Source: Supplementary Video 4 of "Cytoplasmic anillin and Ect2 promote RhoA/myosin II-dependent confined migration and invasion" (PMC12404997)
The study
The authors let human tumour cells migrate through collagen I-coated PDMS microchannels of defined cross-section and ask how regulators of cell division, such as the scaffold protein anillin, behave in interphase cells under confinement.

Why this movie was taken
It is one of four example recordings (Videos 1-4) of HT-1080 fibrosarcoma cells at confining channels (nominally 10 µm wide, 3 µm high, 200 µm long). No drug is mentioned. The same field is shown in three stacked panels: top, GFP-ANLN (GFP-anillin, green); middle, NLS-mCherry (red), a nuclear-import reporter that marks the nucleus and also reports nuclear envelope integrity; bottom, actin (cyan), labelled with the live filamentous-actin dye SPY650-FastAct. Confocal fluorescence imaging; display exposure was raised uniformly. The printed clock runs from 00:00 to 04:10, read here as hours:minutes (units not printed). Scale bar 10 µm.

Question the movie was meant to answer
Where are anillin and actin in the cell, and how do their distributions compare over time, as a cell enters and moves through a confining channel?

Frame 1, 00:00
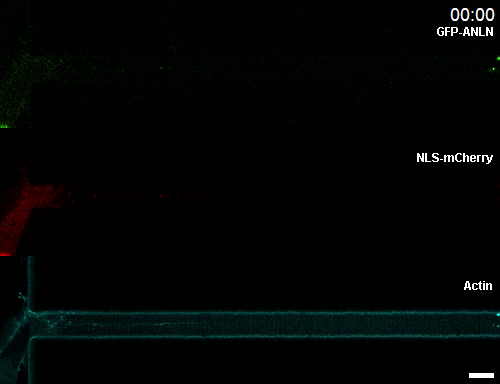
An HT-1080 fibrosarcoma cell is beginning to enter a collagen-coated channel, leading with a cytoplasmic protrusion while its nucleus probably still lies outside. Anillin is a scaffold that binds actin, myosin II, RhoA and membrane. In most interphase cells it is stored largely in the nucleus, then organises the contractile ring after nuclear envelope breakdown in mitosis. The experiment asks whether anillin outside the nucleus joins the cortex of a confined, non-dividing cell, where RhoA-driven actomyosin contraction could help it move.

The protrusion bends around the entrance corner and reaches about 13 µm inside, filled with dim NLS-mCherry. This cytosolic pool alone does not show nuclear rupture, since some reporter is normally outside the nucleus and exposure was raised. Both NLS-mCherry and GFP-anillin brighten sharply at the field's edge, probably the rim of an intact nucleus holding most of the anillin. In the protrusion anillin is faint and diffuse, with no clear cortical band, whereas actin already forms fine bundles and small foci near the tip. A thin actin strand with scattered puncta runs tens of micrometres ahead, either a slender protrusion or a remnant of an earlier cell. The continuous wall signal in empty channel is dye background, not cortex.

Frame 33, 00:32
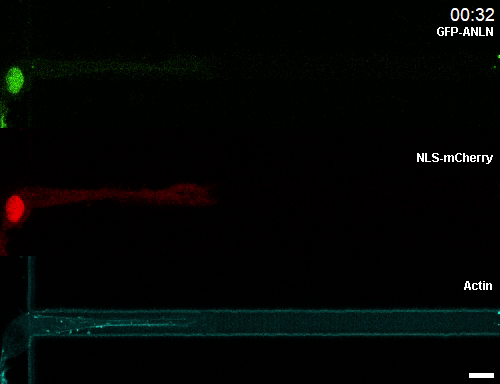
The cell extends a long leading protrusion first and then hauls its nucleus up to the channel mouth. The tip advances from about 13 to about 73 µm inside, near 3 µm/min for the first ten minutes and roughly half that afterwards. Its stalk thins behind a swollen tip, then refills as the nucleus arrives after 00:20, probably because cytoplasm moves forward with the cell body.

The now-visible oval nucleus confirms the earlier guess: it holds most of the anillin and NLS-mCherry, with no clear cytosolic surge to suggest rupture. Actin forms lengthwise bundles and foci in the protrusion, probably traction-bearing. From about 00:24 the faint anillin there is not wholly diffuse: it is about one and a half times brighter on the bundles than beside them, while NLS-mCherry is not, so a little cytoplasmic anillin already associates with front actin. Behind the nucleus anillin brightens more strongly beside dense actin without a matching NLS-mCherry rise, so a cytoplasmic pool is probably joining a contractile rear cortex that could push the nucleus forward, although this region is cut off by the field's edge.

The tip has overtaken the stationary puncta ahead, which favours adherent remnants or a slender process.

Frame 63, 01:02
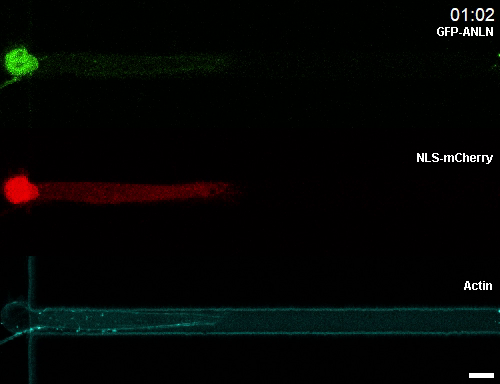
The cell pulls in its rear, fills the leading protrusion, and brings the nucleus to the channel mouth, where entry begins. Between 00:36 and 00:42 the broad, actin-rich rear narrows to a thin tail, the waisted protrusion widens to nearly fill the channel, and its tip slips back almost 10 µm. This timing suggests that rear contraction drives cytoplasm forward while front adhesions partly let go. The tip then regrows to about 80 µm, along lengthwise actin bundles.

The nucleus swings onto the channel axis, and by 01:02 a blunt lobe enters the mouth by about 2 µm, probably because its bulk is too tall for the 3 µm slit. Its fading until 00:58 and sudden brightening are probably focus changes, since both reporters vary together without a matching cytosolic burst; rupture is not evident.

Anillin accompanies actin in the tail, where NLS-mCherry is scarce, strengthening the case for a rear cytoplasmic pool. In the protrusion it remains faint, with a slight preference for the actin bundles that NLS-mCherry does not share.

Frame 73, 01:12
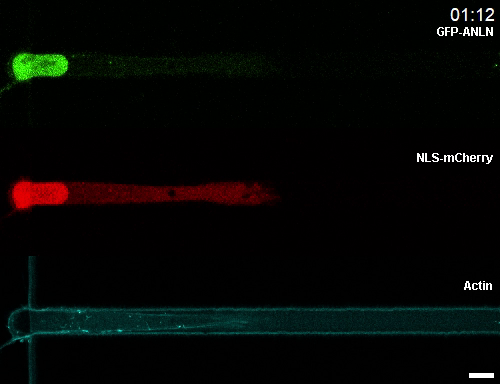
The cell is now squeezing its nucleus into the slit. The leading edge moves from about 2 to 8 µm inside within two or three minutes, then slows to below 1 µm/min and reaches about 14 µm. The rear advances only about 3 µm, so the nucleus stretches into a plug with a bulb outside. The bulb's brighter NLS-mCherry suggests that it remains thicker there, supporting height as the obstacle. No cytosolic burst of either reporter suggests rupture.

Actin cups the bulb and runs into the tail, so rear contraction probably pushes, although pulling from the front could contribute. Anillin persists in the tail but shows no distinct band at the cup.

The protrusion tip stalls until about 01:08, then grows to nearly 100 µm as a waist forms behind it. A dark, reporter-excluding vacuole, perhaps a macropinosome, moves rearward about 16 µm before stopping. Around 01:04–01:08, faint anillin streaks follow the front actin bundles without matching NLS-mCherry streaks, so the weak front association persists.

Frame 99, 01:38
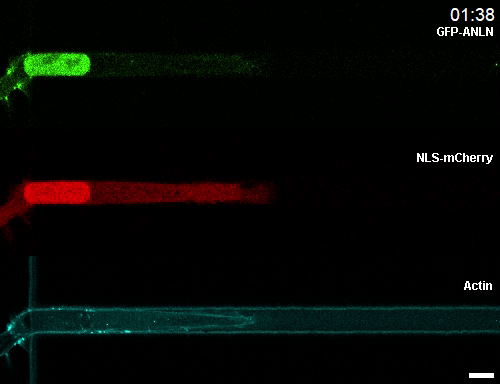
The cell now overextends its front, then lets it collapse as the nucleus slides into the slit. The tip grows from about 99 to 134 µm by 01:24 while a waist thins behind it, then recoils more than 30 µm between 01:28 and 01:34, probably because stretched front adhesions fail under contractile tension.

During the recoil, actin condenses at the apex into a compact focus, and anillin condenses with it, reaching at 01:30–01:32 several times its level in the cytosol behind. NLS-mCherry shows no such peak. A cytoplasmic pool can therefore join the front cortex within about two minutes, probably in a contractile pulse, although passive compaction may add to it. By 01:34 the focus spreads into a transverse band, and by 01:38 into converging bundles behind a thin new edge, as anillin fades.

The nuclear front advances about 9 µm, speeding up after 01:24; the nuclear rear mostly waits until 01:28, then moves about 3 µm as the outer bulb disappears. This timing makes front pulling an unlikely sole driver.

Behind the nucleus, the thin tail is replaced from about 01:20 by a broad, cytosol-filled rear with taut fibres, perhaps trailing body drawn into view. Anillin foci there match actin much more closely than NLS-mCherry, supporting cortical recruitment without evident nuclear rupture.

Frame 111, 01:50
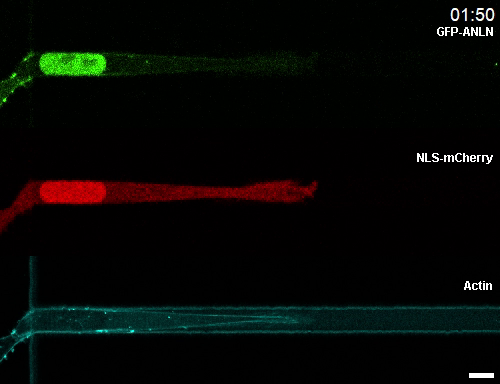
The cell completes nuclear entry while rebuilding its collapsed front. The nucleus glides about 6 µm at a steady 0.5 µm/min, its rear clearing the mouth by about 01:44. Its length stays near 26 µm, so it now moves as one unit instead of stretching, presumably because no thick part remains outside to hold it back. Between 01:40 and 01:46 a tiny bump at its leading corner holds both anillin and NLS-mCherry, perhaps a nuclear bleb; it then disappears. Nuclear NLS-mCherry dips slightly at 01:42 and cytosolic anillin ahead of the nucleus rises by about 40%, so a small leak is possible, although the cytosolic NLS-mCherry change is too slight to establish one.

Behind, retraction fibres are withdrawn and the rear narrows into a smoother neck. Anillin foci line both its edges alongside actin, while NLS-mCherry fills its interior evenly, the clearest sign yet of cortical recruitment and probably of tension there.

The front advances roughly 20 µm by 01:48 along converging actin bundles while a waist forms, then frays and slips slightly. Anillin there remains faint, so the extend-and-recoil cycle is restarting without strong front recruitment.

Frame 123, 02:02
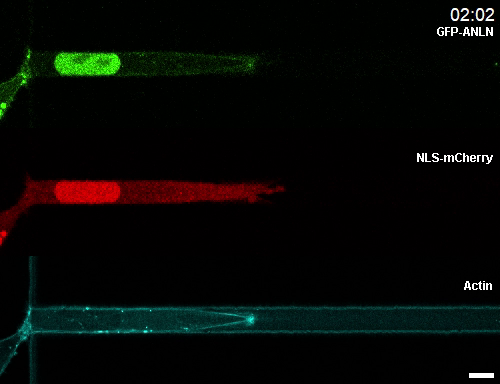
The cell's front recoils again, and anillin again gathers where the actin bundles meet. The bundles' apex slips back about 9 µm by 01:54, regrows by 01:58, then snaps back about 15 µm between 02:00 and 02:02. It condenses into a compact actin focus as the waist refills and frayed remnants trail ahead. Anillin concentrates there in the slip and the final recoil but fades during regrowth, without a matching NLS-mCherry peak. As in the 01:30 collapse, front recruitment is therefore probably coupled to contraction, though passive compaction of the cortex could contribute.

The nucleus still glides at about 0.5 µm/min with constant length until about 02:00, so steady front traction is unlikely to drive it alone. A tiny bump returns at its leading corner around 01:52–01:54 and disappears without evident leakage.

The rear stays anchored at the mouth, where anillin and actin gather into strands, suggesting a tensed cortex. Farther back, round bodies containing both nuclear reporters come into view by 02:02; they may be micronuclei, reporter-filled vesicles, or part of another cell.

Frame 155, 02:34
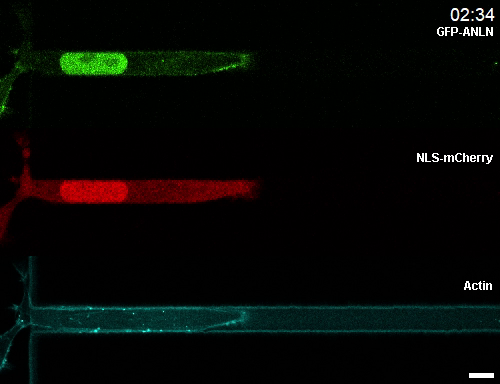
The cell has nearly stalled, with the front cycling while the rear branches, and its nucleus probably leaks slowly. The nucleus, after gliding at 0.5 µm/min, barely moves until 02:18, creeps forward about 2.5 µm by 02:28, then stops again. A nuclear bump stands at the leading corner at 02:18 and is gone by 02:20. From then until 02:30 nuclear NLS-mCherry falls by about 13% while cytosolic NLS-mCherry and anillin rise, then the nuclear reporter partly recovers by 02:34. A bleb that opened and was partly repaired would explain this better than focus or bleaching.

Meanwhile a cytosol-filled process grows from the mouth along the outer wall, opposite the existing tail, carrying actin and anillin foci. This forked rear probably anchors the cell against forward motion. By 02:34 the new process is thin and beaded, perhaps starting to retract.

The front slips by 02:12, regrows about 13 µm by 02:22, then loses about 16 µm, mostly after 02:28. Anillin is fainter during regrowth, gathers with actin at the tip by 02:28, caps the recoiled front at 02:30 more brightly than in earlier recoils, and then lines one oblique edge, without an NLS-mCherry band. This strengthens the link between front recruitment and contraction. Because the nucleus crept while the front was extended, front traction may contribute after all.

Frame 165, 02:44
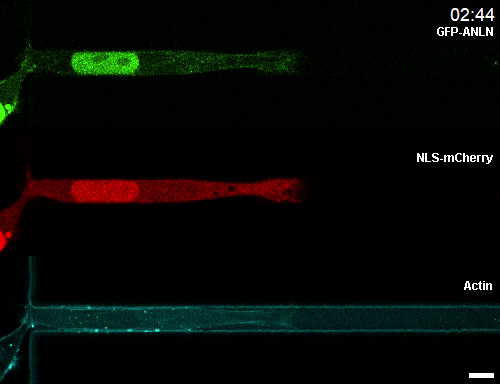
The cell starts moving again as one arm of its forked rear lets go and its front re-extends, and its nuclear envelope probably ruptures. A bump stands at the nucleus's leading corner at 02:38; two minutes later it has collapsed, nuclear NLS-mCherry has fallen by about 11%, and the cytosol has risen by about 13%. Cytosolic anillin ahead of the nucleus rises by about a third, whereas the far larger nuclear anillin pool falls only slightly. These opposite changes fit a burst bleb and not a focus shift. The contrast stays low to 02:44, so the barrier has not visibly recovered. In other cells the same nuclear loss and cytosolic gain of an NLS reporter marks rupture, and re-import marks repair [PMC5896979].

The process along the outer wall breaks up and is gone by about 02:40, leaving a short spike, so its retraction probably removes an anchor. The nucleus glides about 4.5 µm without stretching, close to its earlier 0.5 µm/min. Because the front advances about 18 µm over the same period, the two causes cannot be separated.

The compact actin apex relaxes into long converging bundles as a waist forms. The oblique anillin band disperses into diffuse signal and faint streaks, again tying front recruitment to contraction. Several NLS-mCherry-excluding vacuoles, probably macropinosomes, appear in the front.

The reporter-filled bodies re-enter view beside the widening tail with a much larger, nucleus-like one, preceded by a ruffling, actin-rich edge. The cytoplasm there holds more anillin but less NLS-mCherry than this cell's rear, so it is probably a following cell touching the tail, though a second nucleus of the same cell is possible.

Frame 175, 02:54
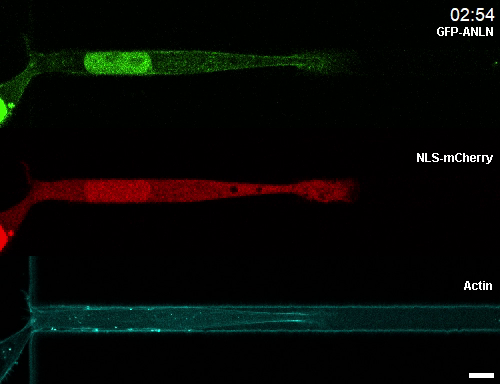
The cell is driving its front forward again while its nucleus glides behind, and the nuclear envelope probably ruptures twice more. The front advances about 22 µm, stretching a long waist, whereas the nucleus moves about 5 µm at constant length, its familiar 0.5 µm/min. The tail stays anchored outside the mouth.

Bumps rich in anillin stand at the nucleus's leading corner at 02:46 and 02:52. Each shrinks or collapses within two minutes, as nuclear NLS-mCherry drops by about a tenth and the cytosol brightens by a similar fraction. This reciprocal exchange fits repeated bursting at one weak spot and not focus or bleaching; little re-import separates the events, so the nuclear contrast steps down. Nuclear anillin falls more gradually, perhaps because it is bound or too large to escape quickly, while cytosolic anillin rises with each step.

Anillin then lines the cell edges and the waist's converging actin bundles while the front still extends. Its recruitment is therefore not limited to recoil, and may reflect both a larger cytoplasmic supply and building tension. One vacuole travels rearward through the waist, consistent with a macropinosome formed at the front.

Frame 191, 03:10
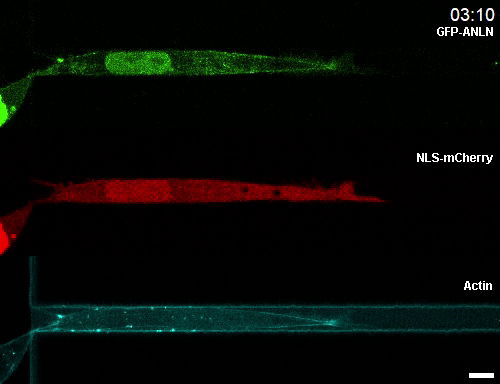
The cell begins to pull its rear into the channel while its front completes another extend-and-recoil cycle. The leading edge gains roughly 16–20 µm by 03:04 as its waist thins. After 03:06 most of it recoils nearly 20 µm, leaving a spike along one wall, probably where adhesion held. Actin bundles converge at an apex that slips back less, and anillin gathers there.

The rear cortex draws inward from about 02:58, forming a notch between strands still tied to the mouth corners. Actin and anillin share a bright focus about 11 µm inside, without an NLS-mCherry peak, probably at a tensed attachment. Only a thin bridge joins the dimmer trailing body, which now favours a following cell.

The nucleus glides about 8.5 µm at its usual speed and length, while its barrier stays weak. Anillin-rich bumps rise at its leading corner at 02:56 and 03:02 and collapse within two minutes, with small further shifts of NLS-mCherry to the cytosol; nuclear contrast sinks to its lowest so far, so re-import is not keeping up with leakage. Nuclear anillin falls by about a fifth as cytoplasmic streaks and a patch behind the nucleus brighten, which favours redistribution from nucleus to cytoplasm over a focus change.

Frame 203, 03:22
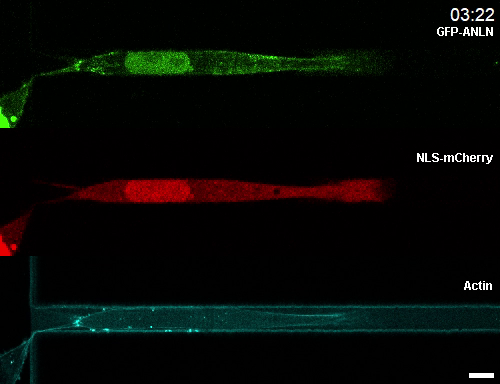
The cell draws its tapered rear deeper into the channel as its nuclear barrier recovers. After a rise at 03:14 and a brief dip at 03:16, nuclear NLS-mCherry climbs steadily while the cytosol dims slightly, giving a clear nuclear outline again by 03:22. This opposite change is what resealing and re-import would produce. Nuclear anillin does not rebound with it, so anillin is not simply re-imported on this time scale, perhaps because actin and cortex retain it. A small bump persists at the leading corner.

Nucleus and rear apex both advance about 7 µm, with nuclear length unchanged, so the rear now keeps pace. Anillin and actin share multiplying foci at this apex and along the nearby edge, without NLS-mCherry peaks, consistent with a tensed, contractile rear. The trailing body retreats as its link stretches into a thin strand, further favouring a separate cell.

In front, the wall spike retracts and the actin apex recoils about 8 µm by 03:12, when anillin condenses there with actin. After 03:14, the edge regrows about 20 µm, a waist forms, and that focus disperses into streaks, repeating the recruitment cycle.

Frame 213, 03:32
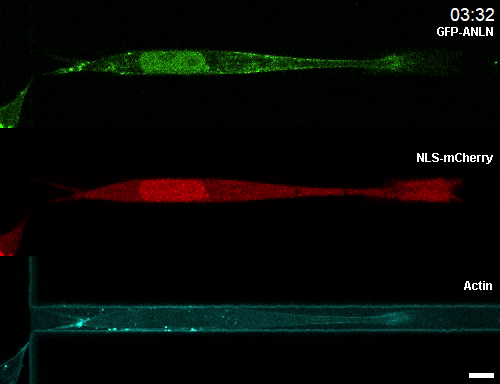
The cell drives its front forward in its fastest sustained extension for some time while the rear holds, and its nucleus leaks abruptly again. The leading edge gains about 28 µm, whereas the nucleus glides only about 6 µm at its usual speed and length. Stretching is therefore taken up mainly by the waist, which thins to about 3 µm and probably stores tension.

Nuclear NLS-mCherry keeps recovering until 03:26, when a bump stands at the leading corner. By 03:28 the bump has shrunk, nuclear reporter has fallen by about 17%, and the cytosol has risen by about 14%, while nuclear anillin barely changes. This fits another envelope rupture at the same weak spot; a slow recovery begins at once, as expected if repair and re-import follow.

The actin apex advances about 25 µm, condensing after 03:28 from long bundles into a broader focus. Anillin concentrates there by 03:32, while NLS-mCherry is brighter farther ahead. Recruitment thus begins during extension, suggesting contractile build-up before any recoil. Anillin remains sparse in the cytosol-filled sheet ahead of the apex, but lines the waist edges.

The rear apex moves only 1–2 µm and keeps its shared anillin–actin foci, so it probably still anchors the cell. Its link to the trailing body is no longer visible by 03:32, as that body retreats, strongly favouring separate cells.

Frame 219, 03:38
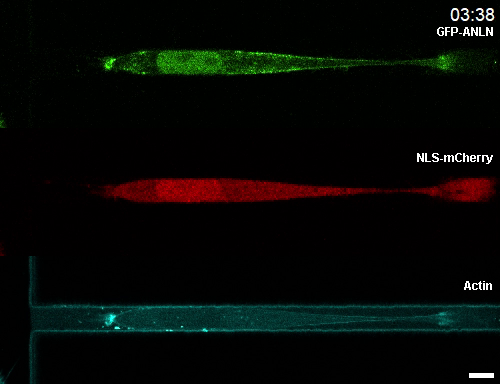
The cell releases its rear and moves as a whole. The bright rear focus, nearly stationary in the last interval, travels about 12 µm in six minutes, while the strands tying it toward the mouth shorten and vanish, leaving specks behind. The nucleus speeds up from about 0.6 to 1.0 µm/min without stretching. This supports the rear as a brake; stored waist tension and rear contraction probably both contribute, since rear and nucleus draw closer. Anillin and actin condense together at the retreating end without an NLS-mCherry peak, as expected for a contractile cap.

In front, the edge gains about 13 µm and the actin apex about 19 µm. Anillin concentrates at the apex without recoil, again suggesting active recruitment. The notched edge deepens, then appears to enclose a reporter-free cavity by 03:36, supporting macropinocytosis, although closure is not resolved.

The nucleus re-imports NLS-mCherry until 03:36, then probably ruptures again: by 03:38 the leading bump has shrunk, nuclear reporter has dropped by about 14%, and the cytosol has brightened by about 20%. Nuclear anillin hardly changes over the same two minutes, so focus cannot easily explain the step.

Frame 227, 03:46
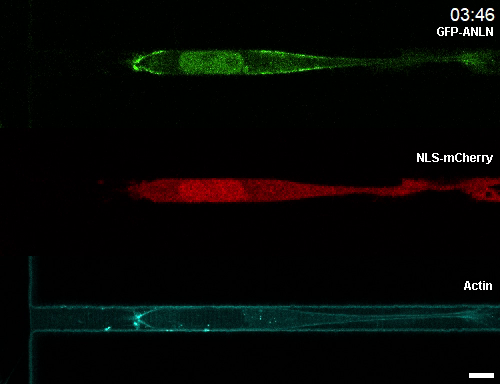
The cell keeps moving as a whole, now with a tensed rear cortex. The rear focus travels about 10 µm and the nucleus about 9 µm without stretching, near 1.1 µm/min, so the faster pace after rear release persists. Actin specks stay behind on the wall, probably adhesion remnants. The rear focus opens into an actin cup with its point backward, and by 03:46 anillin lines this cup and the cell edges ahead of the nucleus almost continuously, about twice as bright at the edge as in the interior. NLS-mCherry shows no such rim, so this is cortical recruitment, consistent with a rear that contracts and pushes.

The front edge leaves view while the actin apex advances several micrometres. Its anillin, compact at 03:44, spreads by 03:46 as the bundles splay, probably as local contraction eases. From 03:42 cytosol bulges from the waist toward one wall with little actin or anillin, perhaps a bleb or thin side protrusion.

Nuclear NLS-mCherry stays low and the cytosol high until 03:44, as expected after a fresh rupture, and only begins to separate again at 03:46. Nuclear anillin keeps declining while the cortex stays bright, consistent with transfer from one pool to the other. A small anillin-containing bump returns at the leading corner.

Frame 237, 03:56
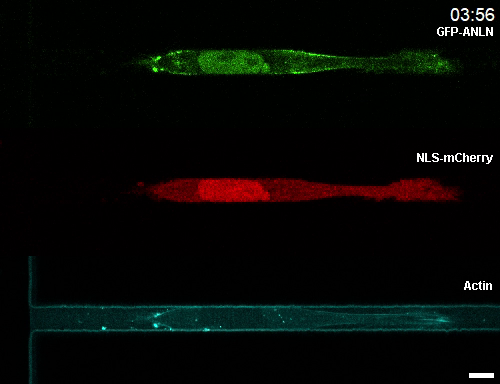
The cell's front lets go while its rear and nucleus keep advancing, which weakens the case for front traction. Between 03:48 and 03:50 the leading edge snaps back into view, and the actin apex slips about 14 µm by 03:56. The waist refills and the side bulge merges into the collapsed front. The nucleus nevertheless glides about 8 µm without stopping, matched by the rear, so rear contraction is probably enough to sustain movement for now.

Anillin condenses with actin at the recoiling apex at 03:50, without an NLS-mCherry peak, then disperses by 03:56 before regrowth. Its recruitment is therefore brief, as expected if it follows a contractile pulse.

At the rear, the actin–anillin cup resolves into two corner foci, probably paired attachments. A reporter-containing speck behind closes from about 14 to 6 µm, suggesting a tethered fragment being reeled in.

Nuclear NLS-mCherry climbs steadily as the cytosol dims, the slow rise expected of a resealed envelope and re-import. Nuclear anillin does not climb with it, and the leading-corner bump persists and enlarges slightly.

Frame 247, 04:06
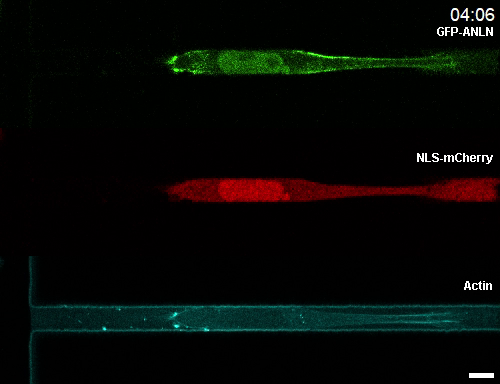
The cell restarts its front while its rear and nucleus keep gliding forward together. Nucleus and rear cap each advance about 8 µm at a steady pace, with nuclear length unchanged, even while the leading edge stalls until about 03:58. This again suggests that the contractile rear can maintain movement without front growth. The edge then gains at least 13 µm, nearly reaching the field's edge, and the waist stretches and thins as cytosol fills a broad new front.

The nuclear envelope probably ruptures once more: between 03:56 and 03:58 the leading-corner bump collapses, nuclear NLS-mCherry drops by about 15% and the cytosol rises by as much. From about 04:00 the nucleus refills and the bump regrows, consistent with repair, and the contrast is largely restored by 04:06.

Actin bundles elongate and splay along the waist, ending well behind the leading edge. Anillin's small apical focus disperses by about 04:00, then faint streaks return along the bundles by 04:06, probably as tension rebuilds. Anillin now lines the waist edges and the cortex ahead of the nucleus more continuously, more than twice as bright as the interior, and stays concentrated with actin in the two rear foci. NLS-mCherry fills the interior evenly instead, so this is cortical recruitment and not simply more cytosolic signal. The cortex keeps its anillin as the nuclear reporter recovers, so anillin released by a rupture may be retained there.

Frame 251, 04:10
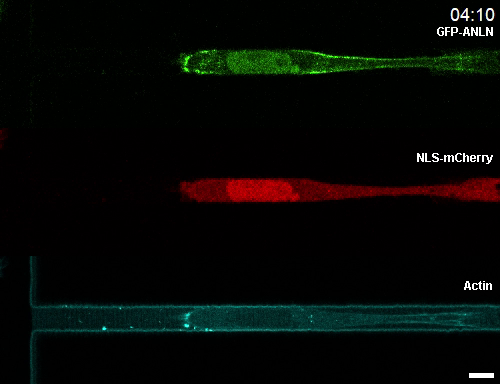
The cell ends the recording moving as a whole, its contractile rear closing into a blunter cap. The rear foci advance about 4.5 µm and the nucleus about 3.5 µm at constant length, close to 0.9 µm/min, so the rear keeps pace or gains slightly. The tapered tail is drawn in, and anillin spreads from the two corner foci into a crescent along the actin cap. A small NLS-mCherry-filled lobe with faint anillin protrudes behind this crescent by 04:10, perhaps a bleb or the last tail remnant.

In front, the waist lengthens forward by roughly 10 µm. Anillin gathers across the splayed ends of the actin bundles by 04:08, then weakens into a thin line by 04:10 without recoil, again suggesting a brief recruitment pulse.

NLS-mCherry remains concentrated in the nucleus, and the leading-corner bump persists. Anillin therefore occupies two pools at once: nuclear, and cortical where it largely accompanies actin. Whether it drives the movement cannot be judged without perturbation.

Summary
An HT-1080 cell enters the slit front first, then squeezes in its nucleus and finally its rear. By 00:32 the protrusion reaches about 73 µm inside. Nuclear entry starts around 01:02: the nucleus stretches into the slit, clears the mouth by about 01:44, then glides at a near-constant 26 µm length, usually at 0.5–0.6 µm/min with a stall around 02:00–02:34.

The front repeatedly extends over converging actin bundles, thins at a waist and recoils (for example 01:28–01:34, 02:00–02:02, 02:28–02:30, 03:06–03:12, 03:48–03:56), probably as adhesions fail under tension. The rear holds at the entrance with a forked tail, then draws inward from about 02:58. After rear release at 03:32–03:38 the nucleus speeds up to about 1 µm/min and keeps going through the last front recoil.

The nuclear envelope probably ruptures and reseals repeatedly. At 02:40, 02:48, 02:54, 03:28, 03:38 and 03:58, nuclear NLS-mCherry drops within two minutes while the cytosol brightens, each time as a bump at the nucleus's leading corner shrinks or collapses; slow recoveries follow, most clearly after 03:16. Smaller leaks are likely from 02:20 and possible near 01:42. The ruptures do not stop the cell.

Rear contraction is a plausible driver, with anillin, known elsewhere to bind actin, myosin II and RhoA, placed to support it. Front traction may also contribute.

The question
The movie answers the question clearly for location and partly for timing. Anillin occupies a nuclear pool and a cortical pool that largely accompanies actin. Before any clear rupture it is mostly nuclear, but already matches actin closely in the tail, is slightly enriched on the front bundles, and condenses with actin at the recoiling apex at 01:30–01:32. Rupture is therefore not needed for recruitment. From 02:40 cytosolic anillin rises stepwise as nuclear anillin falls to about half by the end. By 03:38–04:10 anillin condenses with actin at both ends and lines the cortex ahead of the nucleus at about twice the interior level, whereas NLS-mCherry forms no such rim. Overlap is incomplete: many actin bundles carry little anillin, and actin is not concentrated in the nucleus. Wall dye obscures lateral actin, early rear events lie partly out of view, and function is untested.

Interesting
1. The two reporters part after each rupture: NLS-mCherry returns to the nucleus within about ten minutes in the later cycles, but nuclear anillin does not rebound. Repeated leaks may release anillin that the cortex then retains, each adding to the supply. Another cell from this study (Video 6) shows the same abrupt losses and recoveries, with a lasting cortical gain. Confidence: high for repeated reporter exchange, moderate for retention, because bleaching may dim nuclear GFP. Test: photoconvert nuclear anillin, image a rupture marker such as cGAS, and record full z-stacks.

2. The ruptures coincide with the loss of a bump at one leading corner, so one weak spot may bleb, burst and be patched again. Not every lost bump brings a leak (01:54–01:56). Confidence: moderate. Test: image lamins, BAF or cGAS there at seconds resolution.

3. Anillin gathers at the front actin apex and disperses within minutes, in most recoils but sometimes before any recoil (03:32, 03:38). The condensed focus is brighter in later recoils, perhaps because more anillin is in the cytoplasm. Confidence: high for recurrence, low for cause, since cortex compaction could concentrate it. Test: image RhoA activity and a membrane marker alongside anillin, then locally activate or inhibit RhoA.

4. The nucleus speeds up about 1.7-fold when the rear releases and keeps going through a front recoil. The rear may switch from brake to motor. Confidence: moderate for the association in this one cell. Test: laser-cut the rear anchor or the front waist, with and without myosin II inhibition.

